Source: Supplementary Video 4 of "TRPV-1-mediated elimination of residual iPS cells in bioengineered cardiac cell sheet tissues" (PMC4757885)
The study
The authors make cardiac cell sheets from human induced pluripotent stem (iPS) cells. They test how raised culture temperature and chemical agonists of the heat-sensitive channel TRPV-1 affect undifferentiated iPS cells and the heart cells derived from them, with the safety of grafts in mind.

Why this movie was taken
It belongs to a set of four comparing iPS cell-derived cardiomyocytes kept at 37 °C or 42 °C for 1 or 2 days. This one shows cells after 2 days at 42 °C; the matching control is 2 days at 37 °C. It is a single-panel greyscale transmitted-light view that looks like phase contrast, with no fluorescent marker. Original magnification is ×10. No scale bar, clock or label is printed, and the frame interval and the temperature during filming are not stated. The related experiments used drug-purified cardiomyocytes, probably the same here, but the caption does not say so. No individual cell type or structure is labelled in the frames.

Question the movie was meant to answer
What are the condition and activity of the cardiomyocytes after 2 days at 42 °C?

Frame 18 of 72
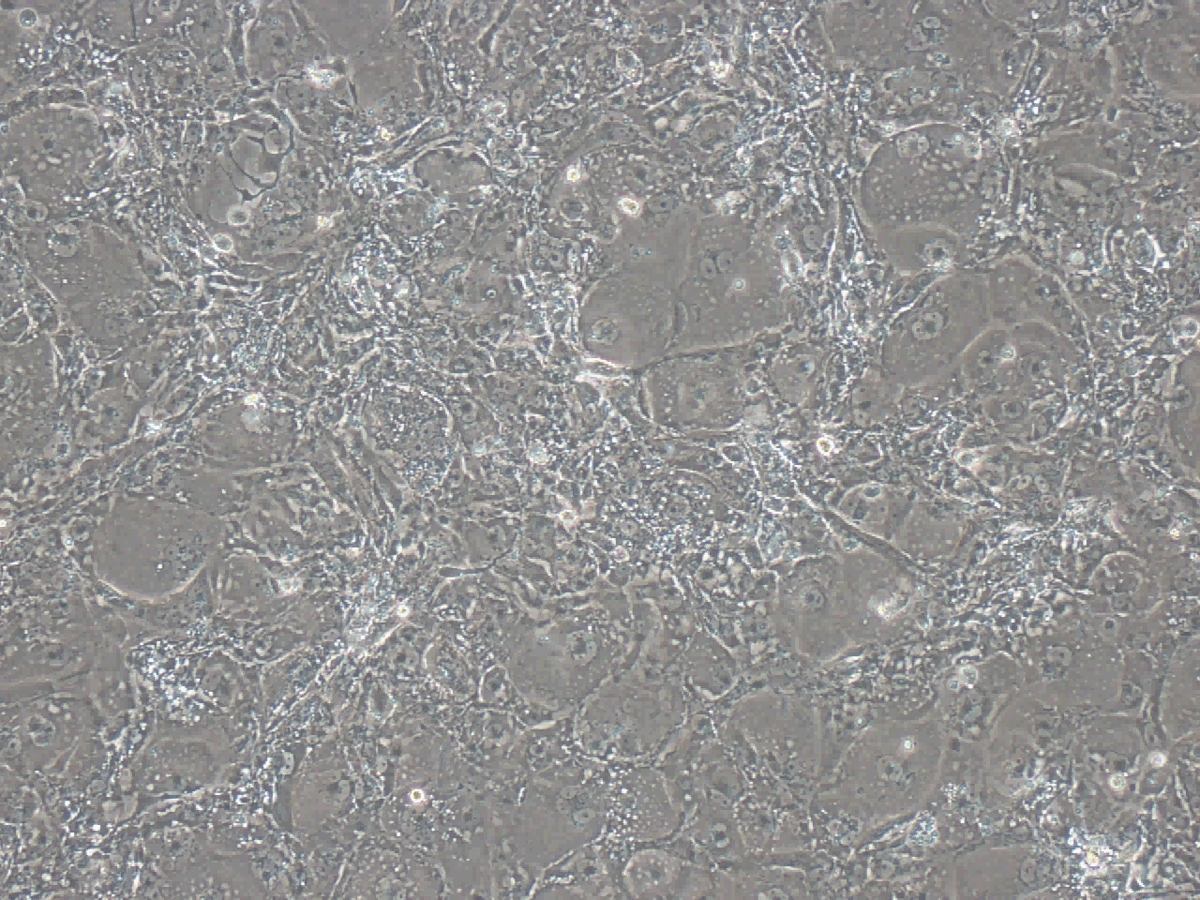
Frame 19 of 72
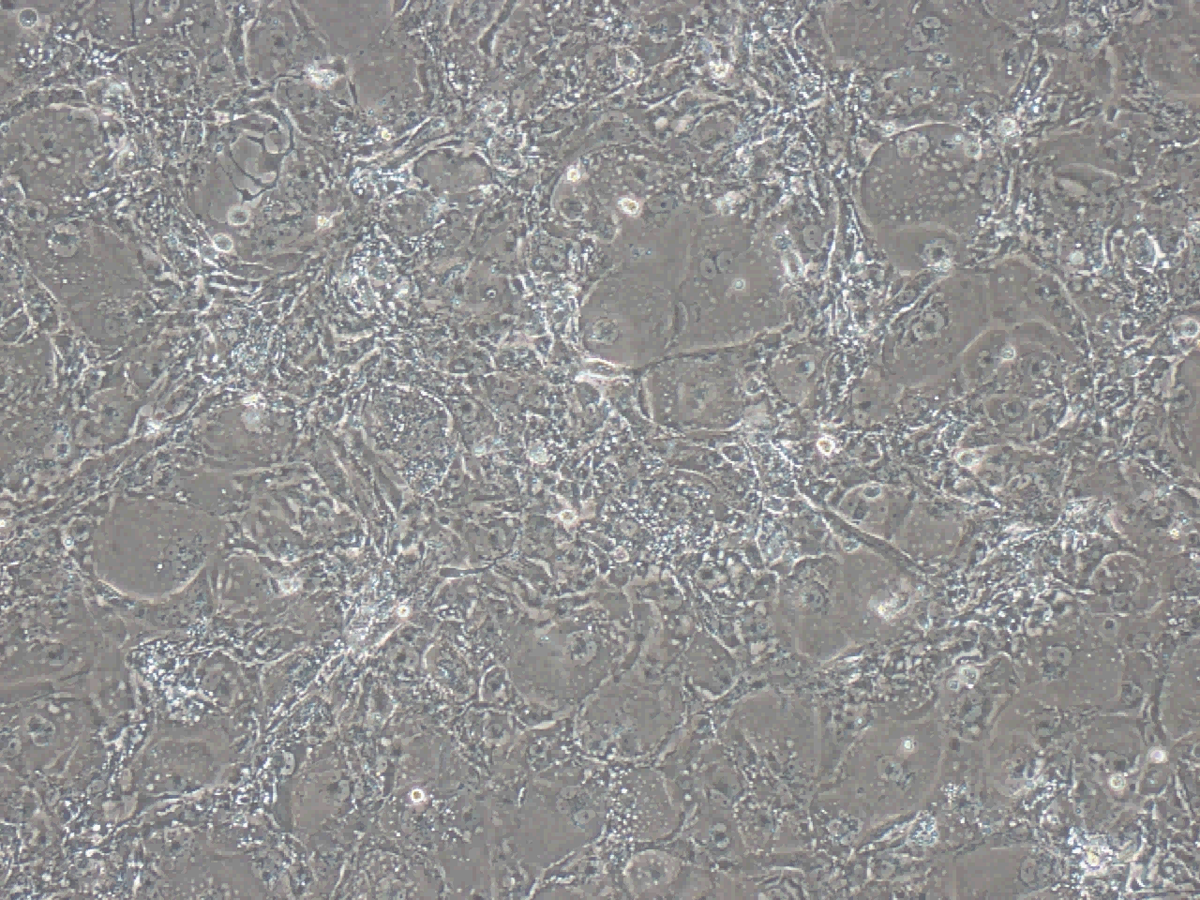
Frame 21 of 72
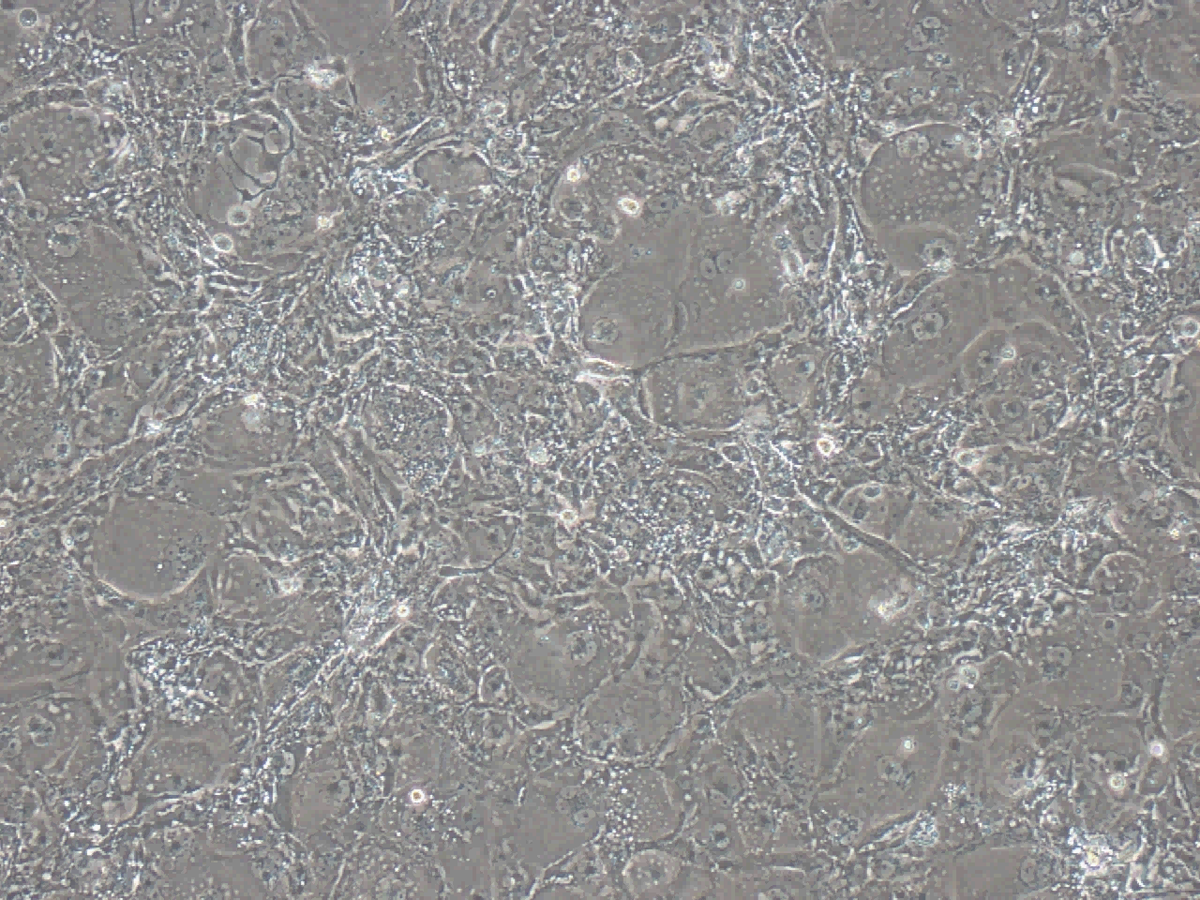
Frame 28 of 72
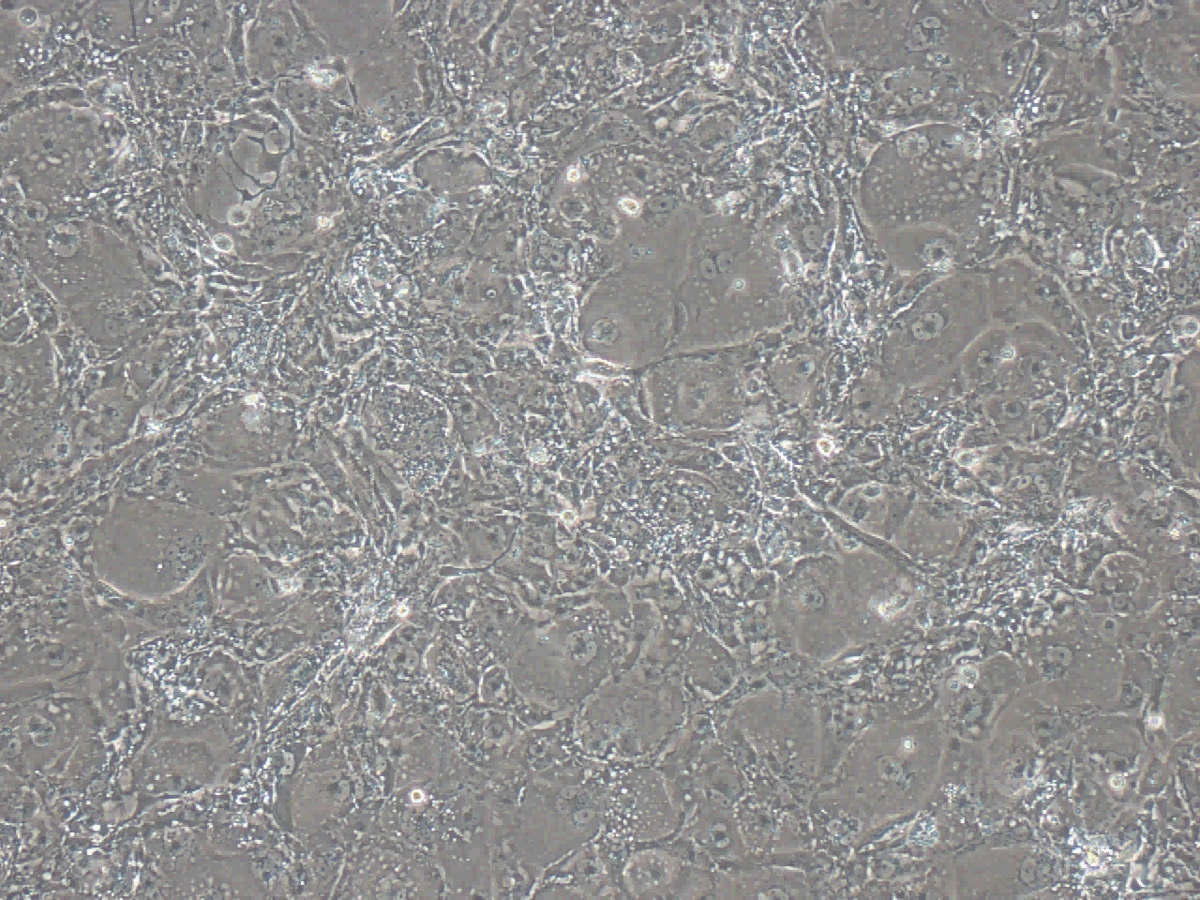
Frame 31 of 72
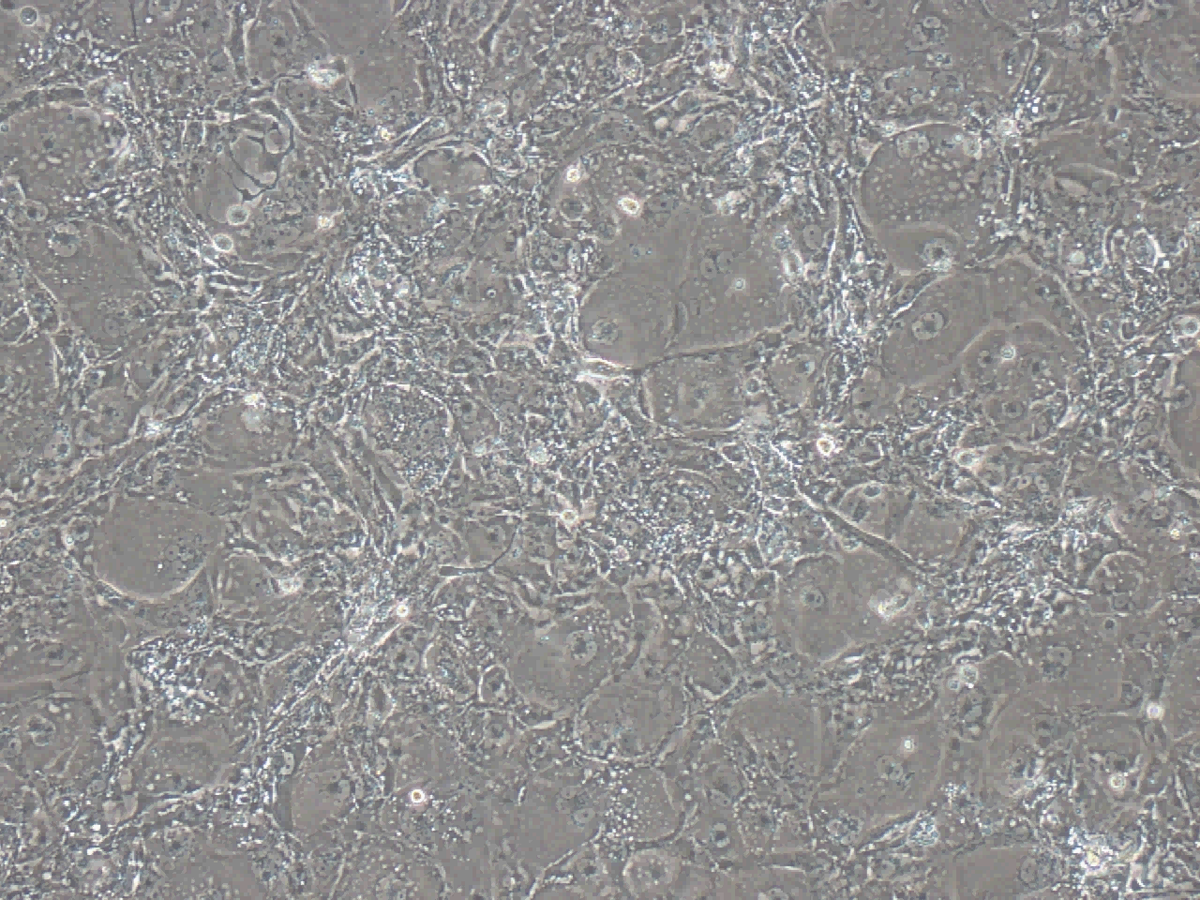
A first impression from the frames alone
Long rests between short contractions: the slow rhythm may lie in pacemaking and not in the contraction itself. Contractions start at frames 18, 43 and 69, so a cycle lasts 25 to 26 frames, yet each pull is mostly over in about four frames and the tissue then rests. Shortening therefore fills roughly 15% of the cycle, a ratio that does not depend on the unknown frame rate. General cooling on the microscope would be expected to slow relaxation as well as firing, so quick recoil with long pauses leans toward selectively slower pacemaking. Heat-altered pacemaker currents or calcium clock are possible causes, but that is inference. The notes report beats about every 15 frames in the 37 °C movie, but no contraction duration for it, and one field per condition cannot assign the cause to heat.

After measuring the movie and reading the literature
Heated heart cells pause longer between normal-length twitches
In both films of human stem-cell heart cells kept at 42 °C, the rests between beats are longer than in both matched 37 °C films while the twitches are no longer, but with one film per condition this could be ordinary variation between dishes.

One field per condition means no test here can separate heat from dish; that comes first. What can be settled is whether the heated cells contract slowly or wait longer between contractions.

In the film of cells kept two days at 42 °C, 3 of 3 beats are found, 25.3 and 26.2 frames apart. The two complete twitches are 2.35 and 2.41 frames wide at half height; the third is cut off. The reader's description holds. A trap had to be cleared: the codec refreshes every 15 frames, making false peaks and holding slow motion. The second recoil falls on a refresh, but the first is free of it and equally brief. Refreshed frames alone show the tissue near baseline at frames 16, 31 and 61. One gap stays: a residual of 0.15-0.28 of peak follows recoil, and no refresh falls between about 3 and 13 frames after half-rise, so a weak slow tail is not excluded in this film. In the day-1 heated film it is absent by 7.55 frames.

Compared with the matched films, the extra time is rest. Intervals are 25.7 and 24.95 frames in 2 of 2 films at 42 °C, and 15.65 and 17.6 in 2 of 2 at 37 °C. Mean twitch widths are 2.38 and 2.09 against 2.76 and 2.57, with overlap at day 1. Proportional slowing predicts 4.10-4.92 at day 2 and 3.00-4.22 at day 1; none of the 5 complete heated beats reaches either range. The contracting share, free of frame rate, is 8-9% against 15-18%.

Heat as the cause is inference. For it: the split follows temperature, and neither one-week film is slow. Against it: two against two can reach only p = 1/6; films not at 42 °C span 12.2-17.6 frames, a ratio of 1.44, as big as the day-1 difference; and the film one week after heat has the shortest twitch of all. In print, untreated preparations span 1049-1635 ms, with electrical systole growing only 0.155 ms per ms of interval, so a slow but ordinary dish would look like this. Stage cooling should lengthen systole, and warming speeds beating. I put heat as cause at 35%, the full reversible version at 25%. Pacemaker current, calcium clock and TRPV-1 are untested.

The paper reports beating as unaffected at two days and gives no timing; figures and supplement show counts, markers and viability. Slowing through diastole is known in these cells; only the link to 42 °C would be new.

Next: many fields per dish before, during and after 42 °C, known bath temperature, 60 frames per second, pacing, voltage dye.

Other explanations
1. Ordinary spread between dishes or fields (about 50%, best single rival). For: spreads of 1.44 within this paper and 1.56 in print; field potential duration (FPD) grows only 0.155 ms per ms of interval, so any slow dish shows long rests and near-normal systole. Against: slow films are exactly the two at 42 °C.
2. Cooling on the stage (about 10%). For: bath temperature unstated, rate falls on cooling (PMC10098744). Against: that paper's discussion cites longer field potentials at low temperature; the main twitch is not longer. A V4 tail, if real, would partly favour cooling.
3. Filming while warm: wrong sign, since warming speeds beating over 24-40 °C; above 40 °C untested there.
4. Different frame intervals (about 5%). Would scale interval and twitch together; the share (8-9% v 15-18%) differs regardless.
5. Codec faking fast recoil: beat 1 of V4 and the refreshed frames speak against it for the main recoil; not excluded for a small late tail.
6. Weaker contraction giving a brief excursion: V4 0.8-1.0 px v V2 1.4-1.65 px fits, but V3 is strongest (2.1-2.2 px) and also brief.

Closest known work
Nearest: PMC5140066 (opened in part). Untreated hiPSC-CM preparations, interval 1049-1635 ms, FPD = 0.1551 x interval + 0.2385. Same: slow preparations carry extra time mainly in diastole. Differs: electrical record, no heat. Left as new: only the association with 1-2 days at 42 °C and its absence at 1 week, unreplicated.
PMC10098744 (opened in part): rate rises with bath temperature, 24-40 °C. Differs: acute, opposite sign.
PMC8245366 (opened in part): slower funny current accompanies slower beating in hiPSC pacemaker cells; agonists act on diastolic slope. Differs: no heat.
PMC7511828 (opened in part): motion vectors of paced hiPSC-CM sheets, rate and relaxation. Differs: no heat.
PMC4514823 (search opening only): TRPV1 agonists in mouse ESC-cardiomyocytes. PMC6978284 (search opening only): ivabradine in CPVT.
Ten searches of titles and abstracts found no beat timing after 1-2 days at 42 °C; a weak absence.

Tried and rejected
Raw frame differences as beat detector: rejected, false peak every 15 frames. The 37 °C day-2 interval of 15.65 frames survives in displacement, so it is not that artefact.
First registration failed on a keyword, rerun. V5 frame 4 is a one-frame jump and was left out of the beat list.
Patch smearing: per-patch widths match pooled ones.
Slow tail hidden by the codec: no sign in V3 at 7.55 frames; in V4 not decided between about 3 and 13 frames.
Measurements against the reading: V4 residual 0.15-0.28; overlap of V1 and V3 twitch ranges (V1 2.03-2.87, V3 1.99-2.25); V6, 1 week after heat, has the shortest twitch of all (1.77, range 1.59-2.12) with the fastest rate, so twitch width differs between dishes independently of slow rhythm and 'everything recovers to control' is not shown; spread of 12.2-17.6 frames among non-42 °C films.
A folder other12 lay on disk with a 3.75-frame cycle; I did not open it, its identity is unverified, view_frames refused it, so it is not counted. It warns that rates or frame intervals may vary widely. Limit reached: V7, V8 (the 42 °C sheet film) and V11-V13 not measured.

